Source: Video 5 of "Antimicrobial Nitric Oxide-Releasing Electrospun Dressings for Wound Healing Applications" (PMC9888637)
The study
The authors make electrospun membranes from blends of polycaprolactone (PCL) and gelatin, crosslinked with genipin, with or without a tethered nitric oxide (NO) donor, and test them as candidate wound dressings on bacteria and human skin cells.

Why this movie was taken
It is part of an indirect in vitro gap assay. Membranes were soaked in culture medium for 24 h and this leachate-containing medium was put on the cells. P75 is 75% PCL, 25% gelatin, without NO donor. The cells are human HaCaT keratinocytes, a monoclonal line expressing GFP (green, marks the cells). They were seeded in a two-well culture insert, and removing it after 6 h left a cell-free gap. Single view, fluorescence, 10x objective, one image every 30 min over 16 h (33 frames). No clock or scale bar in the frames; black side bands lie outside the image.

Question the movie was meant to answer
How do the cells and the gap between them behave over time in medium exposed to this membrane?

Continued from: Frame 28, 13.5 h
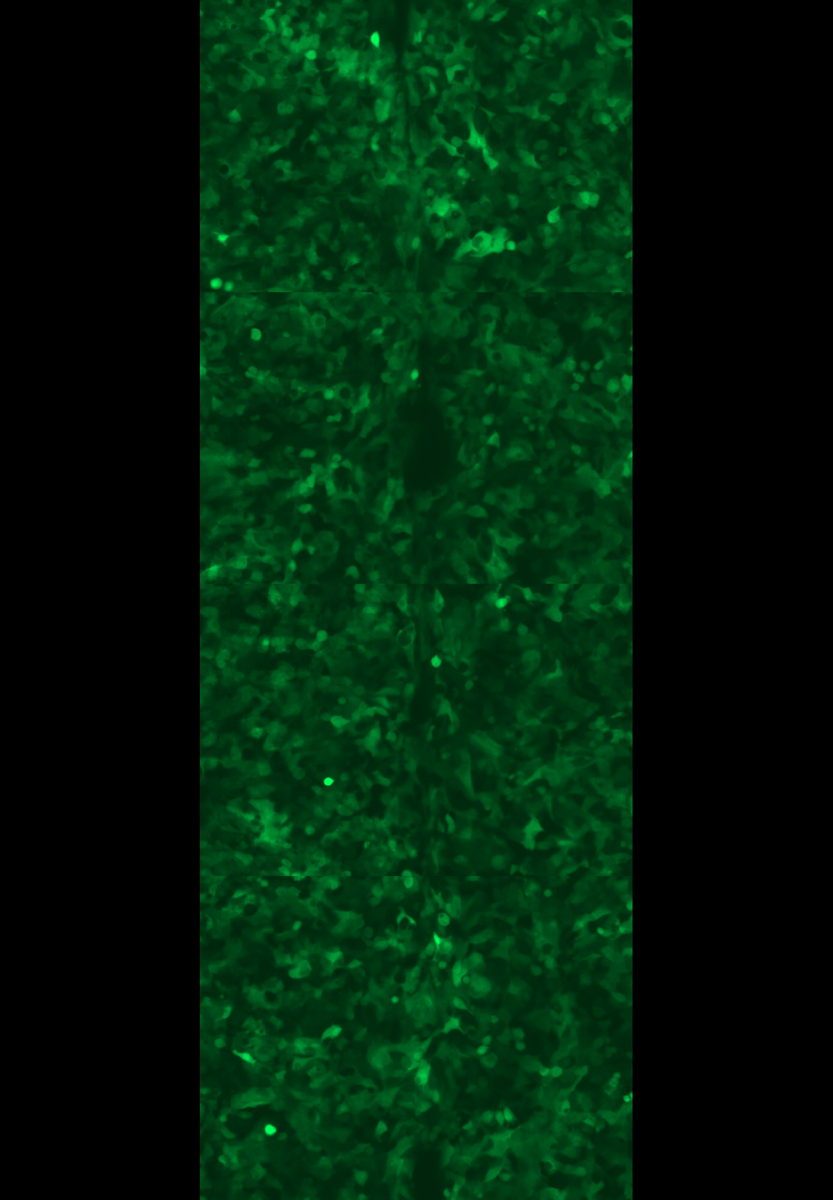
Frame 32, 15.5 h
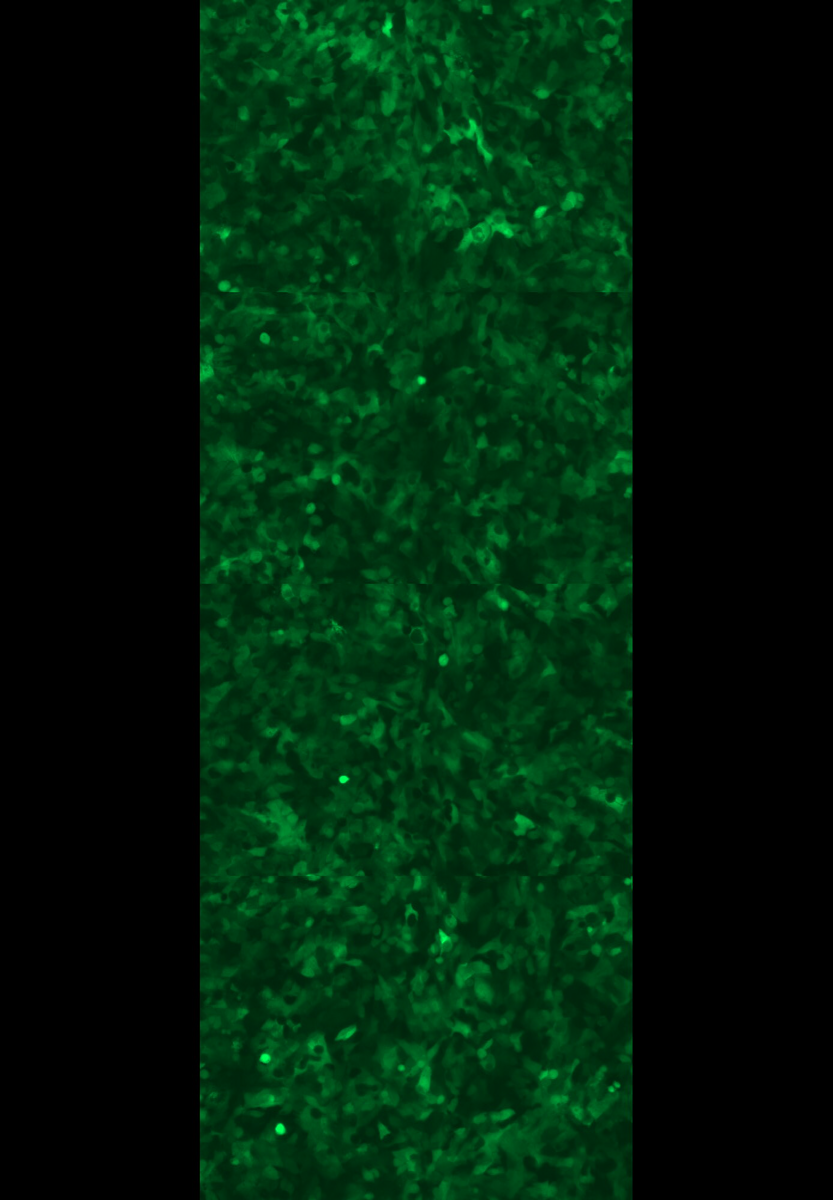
The keratinocytes have now closed the gap, restoring a visually continuous sheet. The small end opening fills between 14 and 15 h and the notch pocket between 14.5 and 15.5 h. Faint cell bodies cover the last pocket, as expected if edge cells crawl in and flatten thinly, although a purse-string contribution remains possible. GFP cannot show whether the junctions have matured into a barrier.

The sheets slow steeply as the last space disappears, and the seam slows first: cells deeper in both sheets still drift inward about two to three times faster than those near the seam. This fits contact inhibition spreading back from the junction, with the tissue between being compressed.

The crescent-shaped cell that compacted by 13.5 h stays round to 14.5 h, becomes irregular by 15 h and is drawn out again by 15.5 h. Rounding and respreading within about two hours suits mitosis, though daughters are unresolved and a passing retraction is possible. Another cell, spindle-shaped at 13.5 h, is round by 14 h and remains so at 15.5 h, through slow mitosis or death. Within a bright cluster, the cell ringing a round body keeps that arrangement, compatible with engulfment or overlap.

P75 leachate therefore permitted closure, but whether it altered the speed requires a control.

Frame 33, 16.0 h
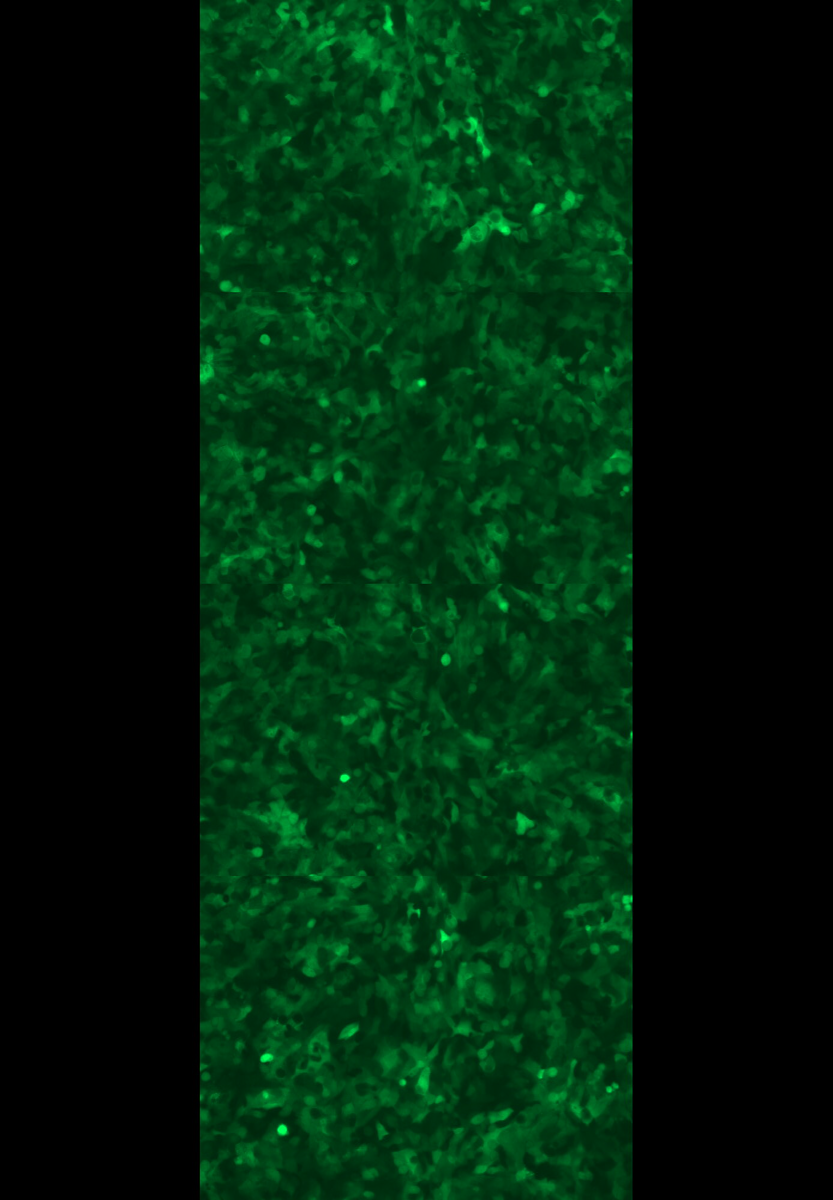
The keratinocytes keep the restored sheet closed to the end of the movie: no opening reappears along the seam during this half hour. This is a weak test of the new contacts, because the tissue is being pushed together rather than pulled apart: cells deep in both sheets still creep toward the former gap several times faster than cells beside the seam, which barely move. All are slower than the fronts while space was open. The pattern fits contact inhibition that acts first at the seam, while cells farther back have not yet stopped and pack in behind it; relaxation of stretched tissue could add to it. Barrier function stays untested.

The cell ringing its neighbour keeps this arrangement while the enclosed body looks less distinct. Cell-in-cell engulfment remains possible, but so do overlap or a large vacuole. Several compact, bright cells persist; they are a small minority and evidently did not prevent closure.

Overall, P75 leachate supported survival, spreading and coordinated migration for 16 h. Mass movement of the sheets accounts for most of the closure, with division probably secondary.

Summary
HaCaT keratinocytes closed the gap by moving as two cohesive sheets. Edge cells, freed from neighbours on one side, probably crawl with lamellipodia and pull followers through cadherin junctions, but GFP shows only the cell bodies. At 0 h the gap took up about half the field and the layers were still loosely knit. By 4 h it had lost roughly a quarter of its width, at first partly by edge spreading, then almost wholly by sheet movement. The sheets started slowly and accelerated about fourfold over the first 6 h, then held a plateau of about 4% of the starting gap width per hour per side until about 11 h. Cells far behind the margins moved as fast as the edge. By 10 h one front had formed a short pointed projection, while a notch, left from a sparse bay present at the start, lagged on the opposite side. The sheets met at about 11 h and had merged along most of their length by 13.5 h. The last pocket filled between 14.5 and 15.5 h, and the sheet stayed closed at 16 h. Cells slowed first beside closed stretches, which fits contact inhibition, while cells farther back kept packing toward the seam. Division probably contributed little over this time.

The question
In P75-conditioned medium, the keratinocytes stayed largely spread and cohesive and closed the gap within about 15.5 h. The frames at 0, 4 and 10 h show both margins advancing, 13.5 h shows the remaining pockets, and 16 h shows a visually continuous sheet. The movie therefore answers clearly how the cells and gap behaved. It answers only partly what the leachate did: it did not prevent closure or cause widespread loss. In five companion movies, whose treatments are not labelled, sheets show the same gradual acceleration, so the slow start is not peculiar to P75; most close several hours earlier, from narrower starting gaps, and all five reach somewhat higher plateau speeds. Without an identified control and replicates, that difference cannot be assigned to P75. GFP also cannot separate migration fully from spreading and division, or show barrier function. The cells never touched the membrane, so its surface was not tested.

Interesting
1. Cells at the outer border of the view moved as fast as those at the front, and the tissue there grew brighter rather than thinner. Tissue therefore flows in from outside the view, although spreading and division may add area. In other monolayers, acceleration and coordination spread backward from a wound edge (PMC4109844); here any such delay was not apparent within the field. I am confident of the movement, less of its cause. Velocity maps over a wider field, traction microscopy, and E-cadherin or division blockers would test it.

2. One front sharpened into a point by 10 h, with fast, elongated cells converging on its tip, and made first contact. The body at the very tip stayed small and round, so flat cells behind it may be the real leaders; a locally stronger push from behind is an alternative. Confidence is moderate. Rac1 or actin reporters and laser ablation of the tip cells could decide.

3. A few cells stayed round for hours, and one bright cell ringed a round body from about 2.5 h to the end. This could mean mitotic arrest, death, or cell-in-cell engulfment, but overlap or a vacuole is also possible. Confidence is low. Confocal stacks with membrane, chromatin and caspase markers, with and without leachate, would test this.

